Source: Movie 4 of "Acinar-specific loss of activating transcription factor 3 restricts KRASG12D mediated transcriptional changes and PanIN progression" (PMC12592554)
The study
The authors ask what the stress-response transcription factor ATF3 does inside pancreatic epithelial cells expressing oncogenic KRAS G12D. They compare acinar cells, organoids and tissue from mice with KRAS G12D and intact Atf3 (Ptf1a-creERT/+ KRAS G12D/+) with those from mice also lacking Atf3 (APK).

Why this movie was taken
It shows the genotype with intact Atf3; a companion movie shows APK. Organoid lines were established from mouse pancreas two weeks after cerulein-induced injury, passaged, and seeded at 6,000 cells per well inside Matrigel domes (the "inclusion" model). Single panel, grayscale brightfield, no fluorescent marker, Incucyte S3 live imaging. The methods give one image every 6 h for inclusion cultures; the printed clock runs from 1 d 0 h to 7 d 0 h. Field 10.28 x 8.19 mm; scale bar 2.40 mm. The paper does not identify the large dark round objects with bright centres in the first frame.

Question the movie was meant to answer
How do the number, size and appearance of organoids of this genotype change over a week in Matrigel?

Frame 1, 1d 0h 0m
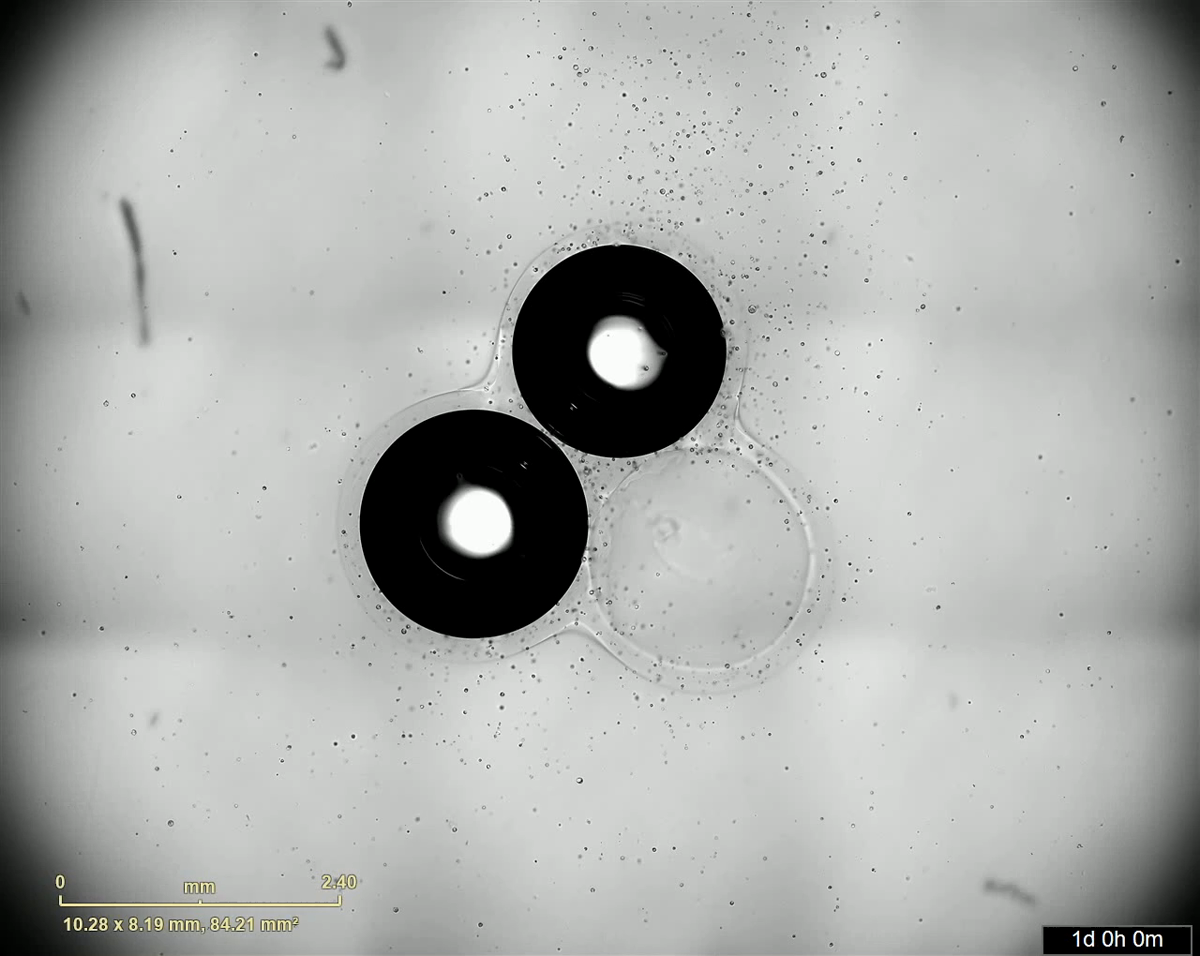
These are pancreatic epithelial cells carrying oncogenic KRAS G12D with Atf3 intact, embedded in Matrigel, a laminin- and collagen IV-rich gel that stands in for basement membrane. In other pancreatic organoid cultures, single cells or small fragments divide, set their basal side against the gel and their apical side inward, and open a lumen that swells as ions and water are secreted into it. KRAS G12D keeps growth signalling through pathways such as MAPK active and favours a duct-like state in acinar cells. ATF3, induced by stress such as cerulein injury, may tune this programme. The movie tests how many seeded units become organoids, and how large and how cystic or dense they grow; ATF3's contribution needs the APK comparison.

At day 1 the culture is still at the starting stage. The cells sit as hundreds of scattered specks, mostly a few tens of micrometres across, so they are probably single cells or small clumps, and some may be dead. None has a resolvable large lumen. They are unevenly seeded, crowded above and around the central discs, so neighbours may later compete or merge there. The two discs, nearly 2 mm wide, are far too large for day-old organoids and are probably air bubbles trapped in the gel; the pale ring beside them may be another bubble or its imprint.

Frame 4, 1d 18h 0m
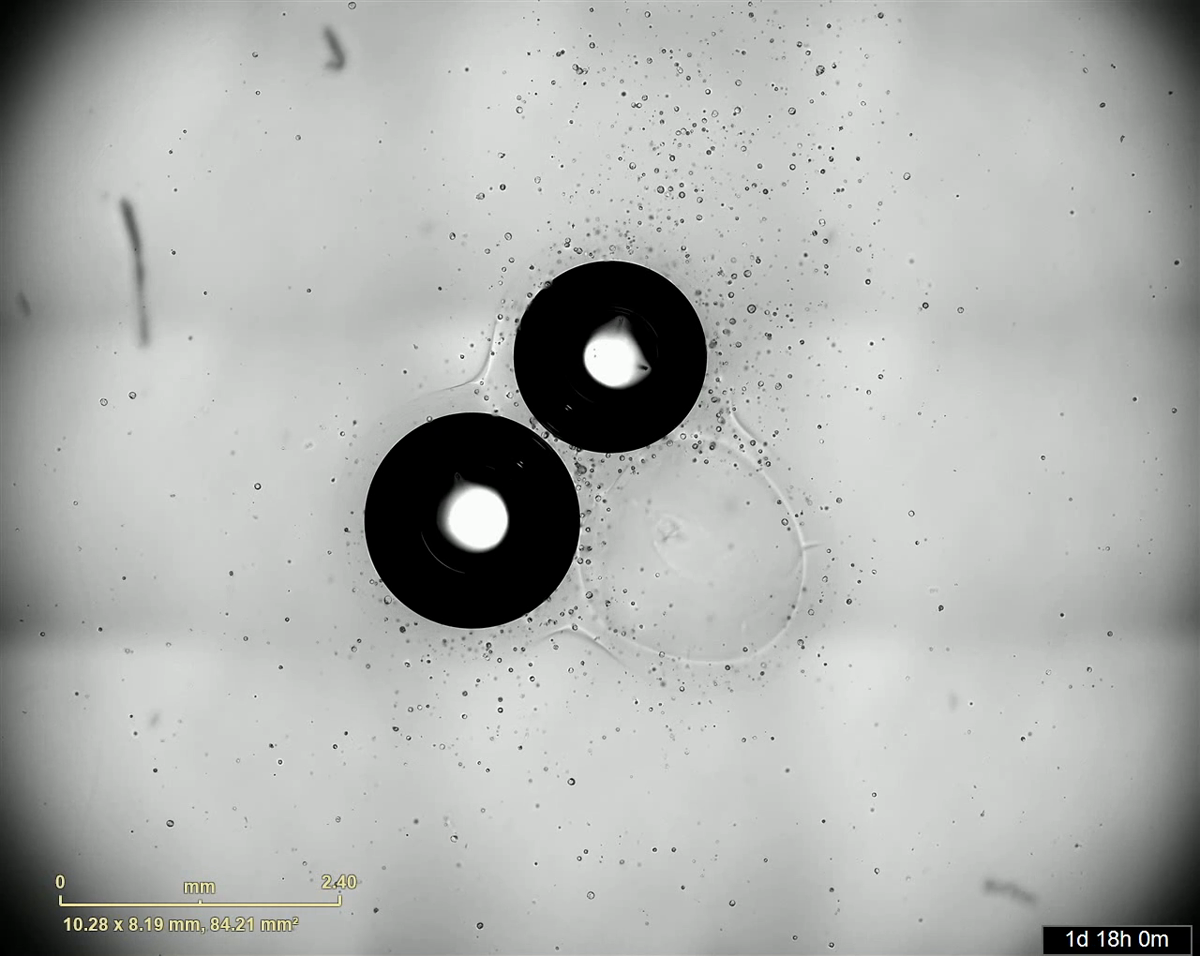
Part of the seeded population is now starting to form organoids. Many former specks have rounded up and enlarged where they sit, the largest reaching roughly 60-80 µm, and the change is clearest from about 1 d 12 h. Because they mostly hold their places in the gel, they are growing rather than gathering by migration. Several show a dark rim around a paler centre, which suggests an epithelial shell around an early lumen, although a solid sphere can look similar in brightfield. Well-separated units typically gain about 1.7-fold in volume over these 18 h. One round of division per day, sustained by KRAS G12D signalling, could supply that alone, so fluid secretion into a lumen is possible but not yet required.

The response is uneven: many specks stay small, so these units are probably dead, arrested or slower to start. Growing structures are most numerous where cells were seeded densely.

Both discs shrink steadily, the upper from about 1.8 to 1.6 mm, which supports air bubbles losing gas into the gel rather than anything cellular.

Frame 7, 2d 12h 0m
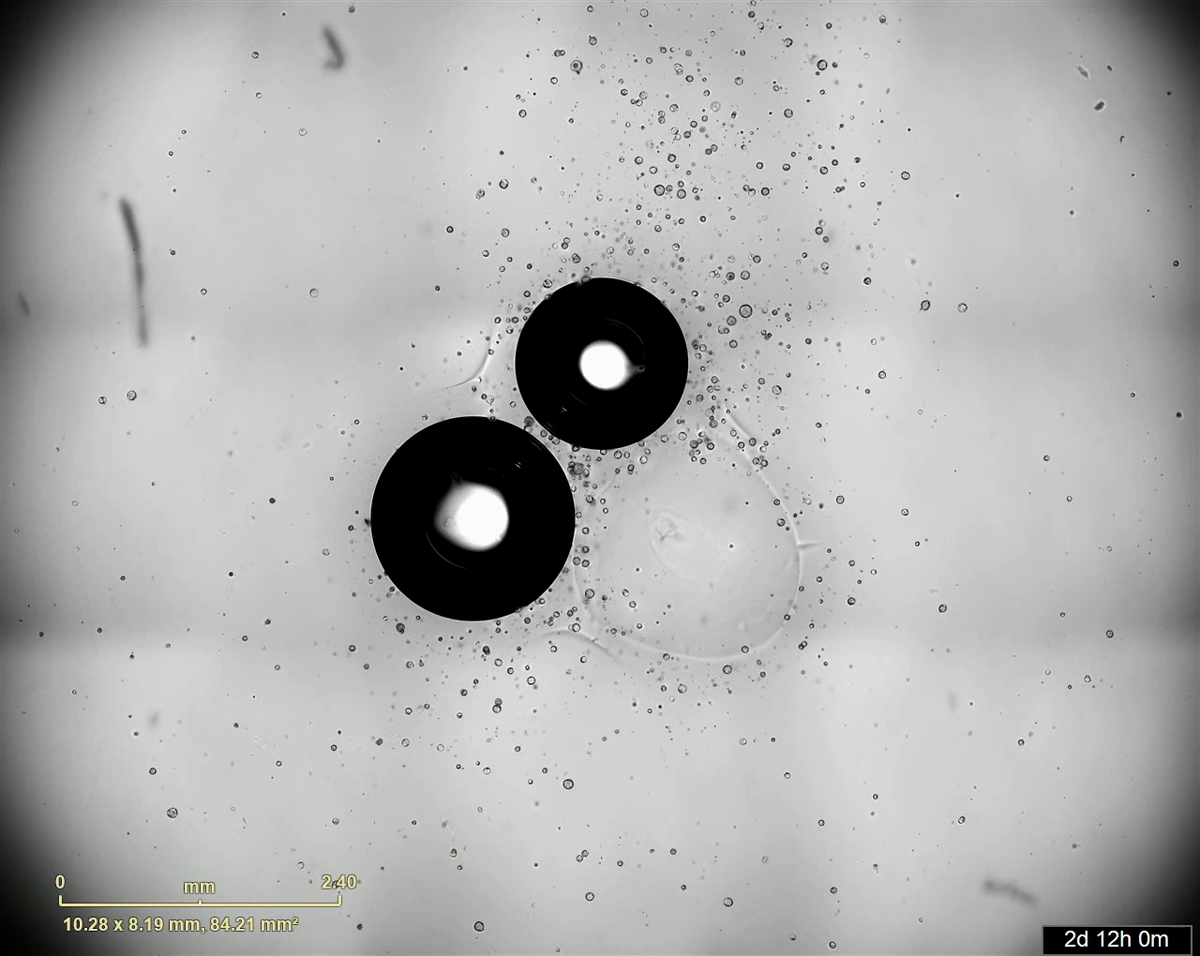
The organoids have moved from starting up to steady expansion. Most structures that had already rounded up grow at each time point, and separate ones typically about double in volume in 18 h. One of the largest, beside the upper bubble, widens from about 80 to 115 µm, roughly a threefold gain. Its thin dark rim now encloses a wide paler centre, which strengthens the case for an epithelial shell around a fluid-filled lumen. Secretion into that lumen probably adds to the volume from KRAS-driven division, though brightfield cannot separate the two.

Not every unit takes the cyst route. Near the sparse edge of the field, two small round units have stretched into flat patches, so their cells have probably met the plastic and are spreading on it; stromal contaminants are an alternative.

Others, notably in the crowded gap between the bubbles, stay darker and may be denser, overlapping or out of focus; fusion is not clear. Isolated organoids in sparse gel also enlarge, so growth does not require close neighbours. Many specks still lag, widening the size spread.

Organoids beside the shrinking upper bubble shift slightly toward it, probably carried by relaxing gel rather than migrating.

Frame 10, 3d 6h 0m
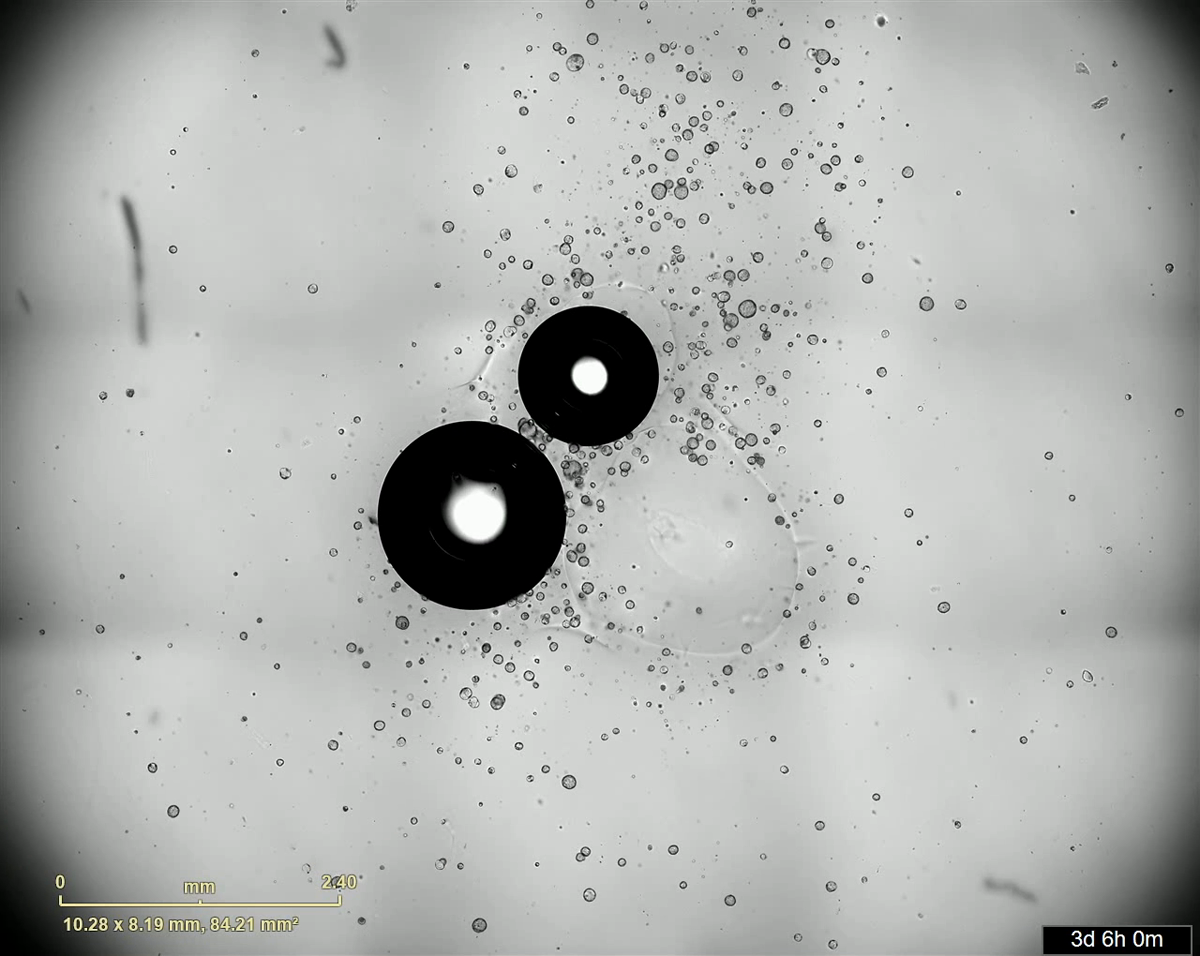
The organoids keep expanding, and more of the slower units now join them as distinct spheres. The large one beside the upper bubble widens from about 115 to 150 µm, slightly more than doubling its volume in 18 h. That is slower than its earlier threefold gain, though small errors in diameter matter, and separate organoids in general still about double. Isolated organoids enlarge too. Continued division under KRAS G12D plus luminal secretion probably drives this.

The larger organoids stay round with smooth edges, which fits a cohesive epithelium under even pressure. Their interiors stay about as pale relative to the surrounding gel as before, although they are wider and finely mottled. That gives no sign of cells filling the centre and fits a thin wall seen face-on over fluid, but brightfield cannot exclude a solid core. Two near-touching neighbours above the upper bubble still keep separate outlines, so crowding has not produced clear fusion there.

The upper bubble shrinks from about 1.5 to 1.2 mm, leaving a faint, mostly cell-free arc at its former edge. This supports the pale ring being an older bubble's imprint.

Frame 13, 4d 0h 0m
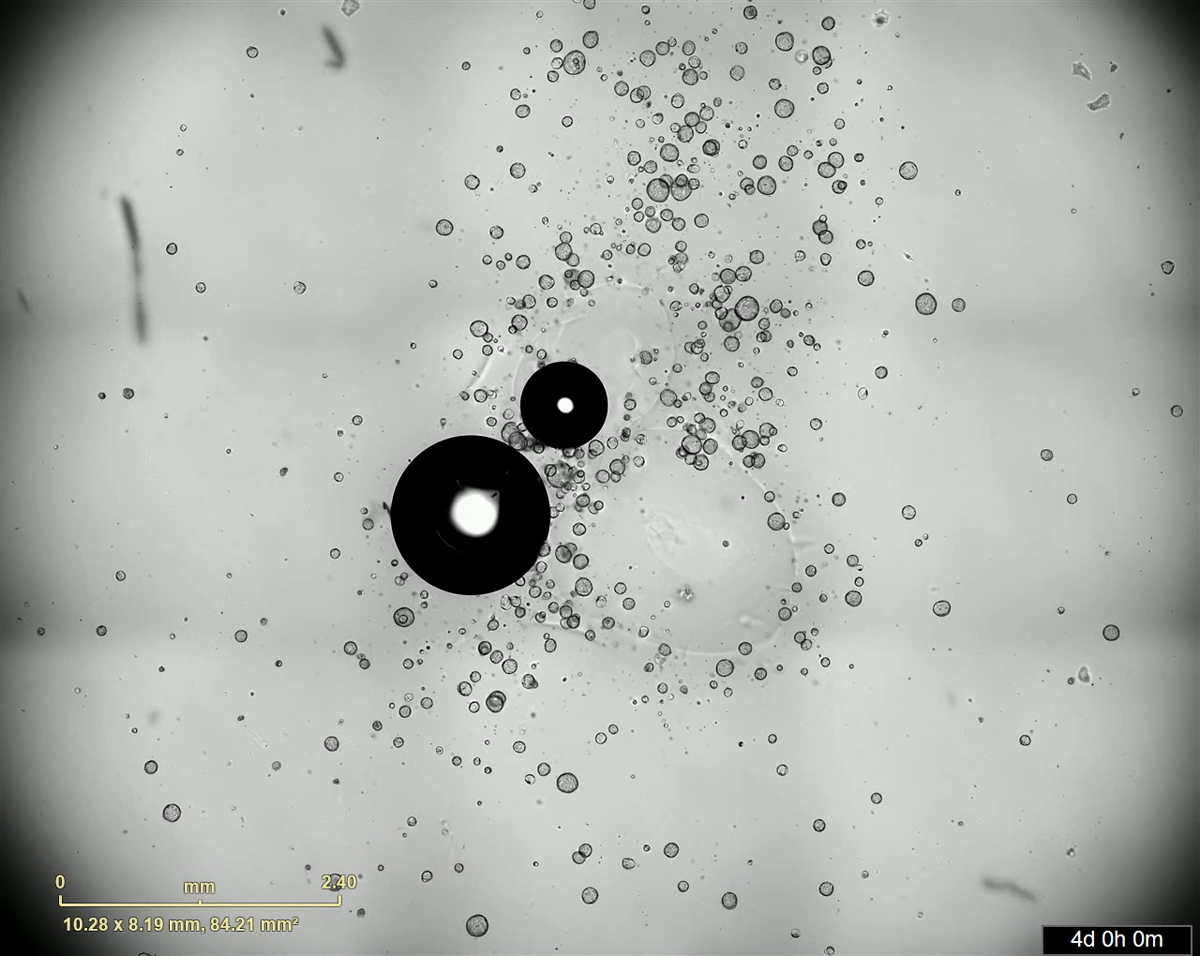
The organoids keep expanding with no sign of a plateau. The large one beside the upper bubble widens from about 150 to 200 µm, roughly 2.4-fold in volume, so the slowdown suggested last time was probably within measurement error. Isolated organoids enlarge too, and many smaller units are now distinct spheres, though numerous specks still lag.

The larger organoids have a thin, sharp rim around an evenly grey, finely mottled interior. That pattern fits a cell layer seen face-on across a fluid-filled lumen, and is less suggestive of a solid, dense mass, but brightfield cannot exclude cells inside. Division driven by KRAS G12D probably enlarges this wall while secretion fills the lumen.

Growth now presses neighbours together. The pair above the upper bubble touches or overlaps in projection, yet both outlines persist, so fusion is still not evident. As that bubble shrinks from about 1.2 to 0.75 mm, most of the vacated area stays organoid-free, which argues against rapid migration into it.

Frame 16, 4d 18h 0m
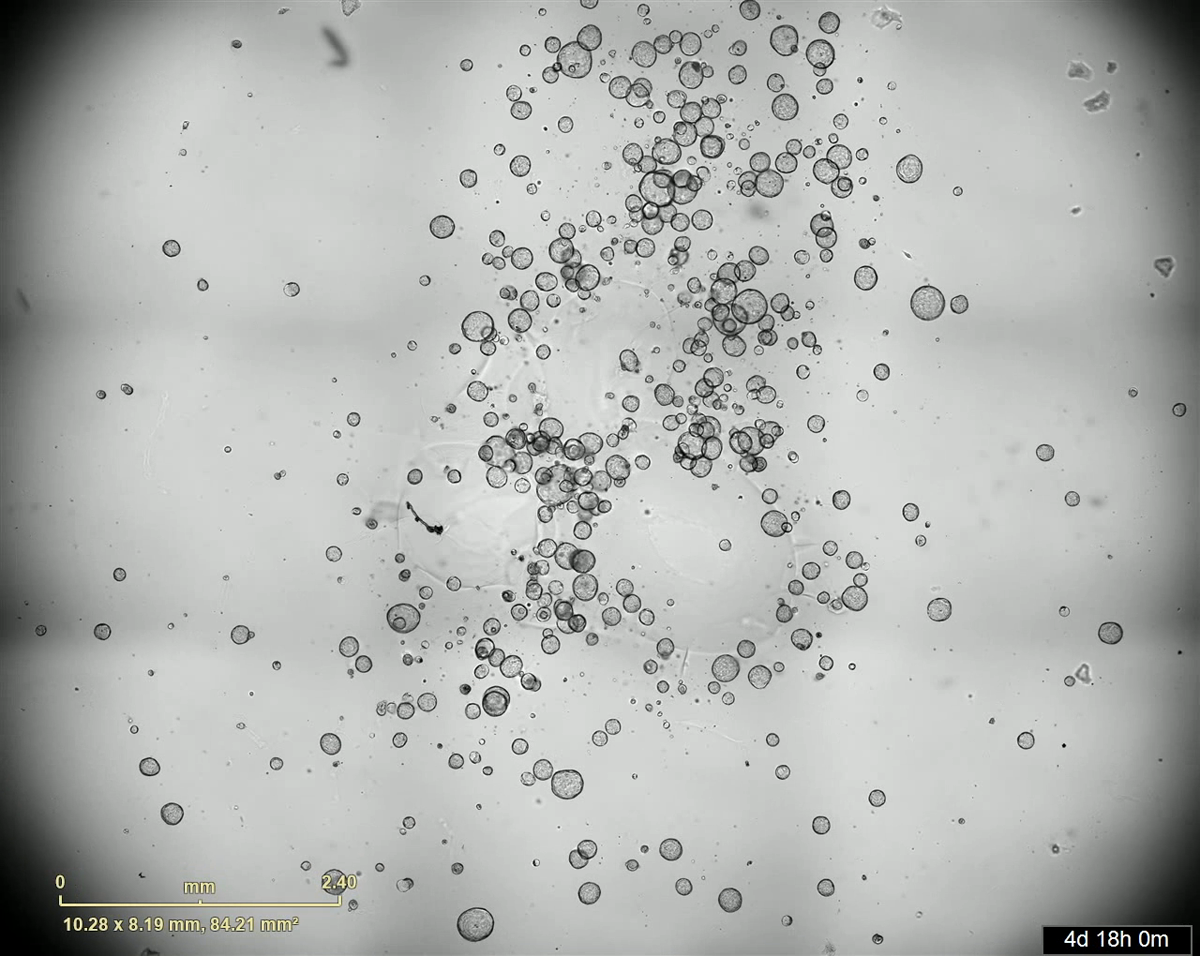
The organoids are still expanding, and volume growth shows no plateau, but one cyst now loses volume. The large organoid near the former upper bubble widens from about 200 to 290 µm, roughly threefold in volume. An isolated organoid in the sparse gel nearby grows even faster, from about 180 to nearly 300 µm, so sparse neighbours may leave it more room or nutrients. Thin, smooth rims around pale, mottled interiors suggest an epithelial wall stretched over fluid. KRAS G12D-driven division probably enlarges that wall while secretion inflates the lumen, though brightfield cannot separate them.

At the edge of the area vacated by the upper bubble, one smooth organoid reaches about 210 µm by 4 d 12 h, then shrinks to about 180 µm and darkens within 6 h. Its wall has probably leaked; this is the first sign that inflation can fail.

Dense regions are now packed with crossing outlines. Most neighbours keep separate contours, so they probably overlap at different depths rather than fuse. Smaller organoids still lag.

The upper bubble dissolves to a remnant and then disappears. The lower one, still about 1 mm wide, vanishes within the last 6 h, faster than its earlier shrinkage predicts. A fibre out of the focal plane disappears in the same step, so handling of the medium may have dislodged both, and could also have disturbed the leaking cyst. Few organoids occupy the bubble's site, which fits it not being cellular.

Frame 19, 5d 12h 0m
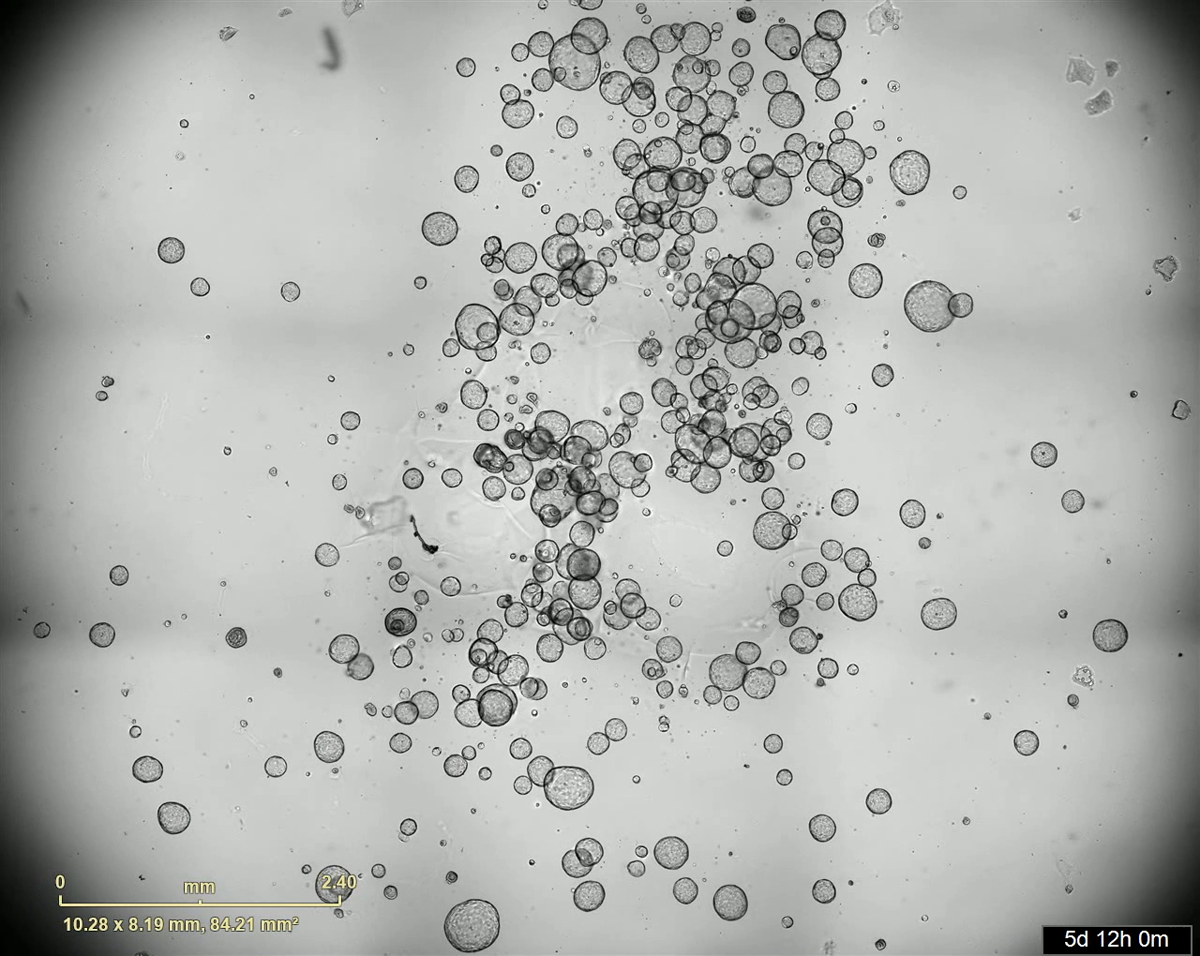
Most organoids still inflate, but collapse now spreads, and one collapsed cyst refills. The large one near the former upper bubble widens from about 290 to 400 µm, about 2.5-fold in volume, and the isolated one from about 300 to 440 µm, roughly threefold. The isolated organoid now overlaps a slower-growing neighbour, though both outlines persist.

At least four organoids shrink and darken or fold, each within a single 6 h step. By 5 d 6 h, one at the lower left of the dense region drops from about 310 to 260 µm and one in the area vacated by the upper bubble crumples. By 5 d 12 h, one in the crowded gap folds, from about 365 to 265 µm, and an isolated one farther left drops from about 225 to 175 µm. A solid mass would hardly lose volume so fast, so this is the strongest evidence yet for fluid-filled lumens. Because an isolated organoid also collapsed, crowding is not required.

The cyst that first lost volume at 4 d 18 h stays folded to 5 d 6 h, then pales and widens from about 175 to 225 µm by 5 d 12 h. Its wall must therefore have resealed while its cells still secrete. In mouse pancreas organoids, such inflation, sudden collapse and regrowth has been filmed, and modelled as rupture at a critical pressure [PMC7903752]. Pressure rupture is a probable cause here, though the tear itself is not seen and cell death may explain cases that stay dark.

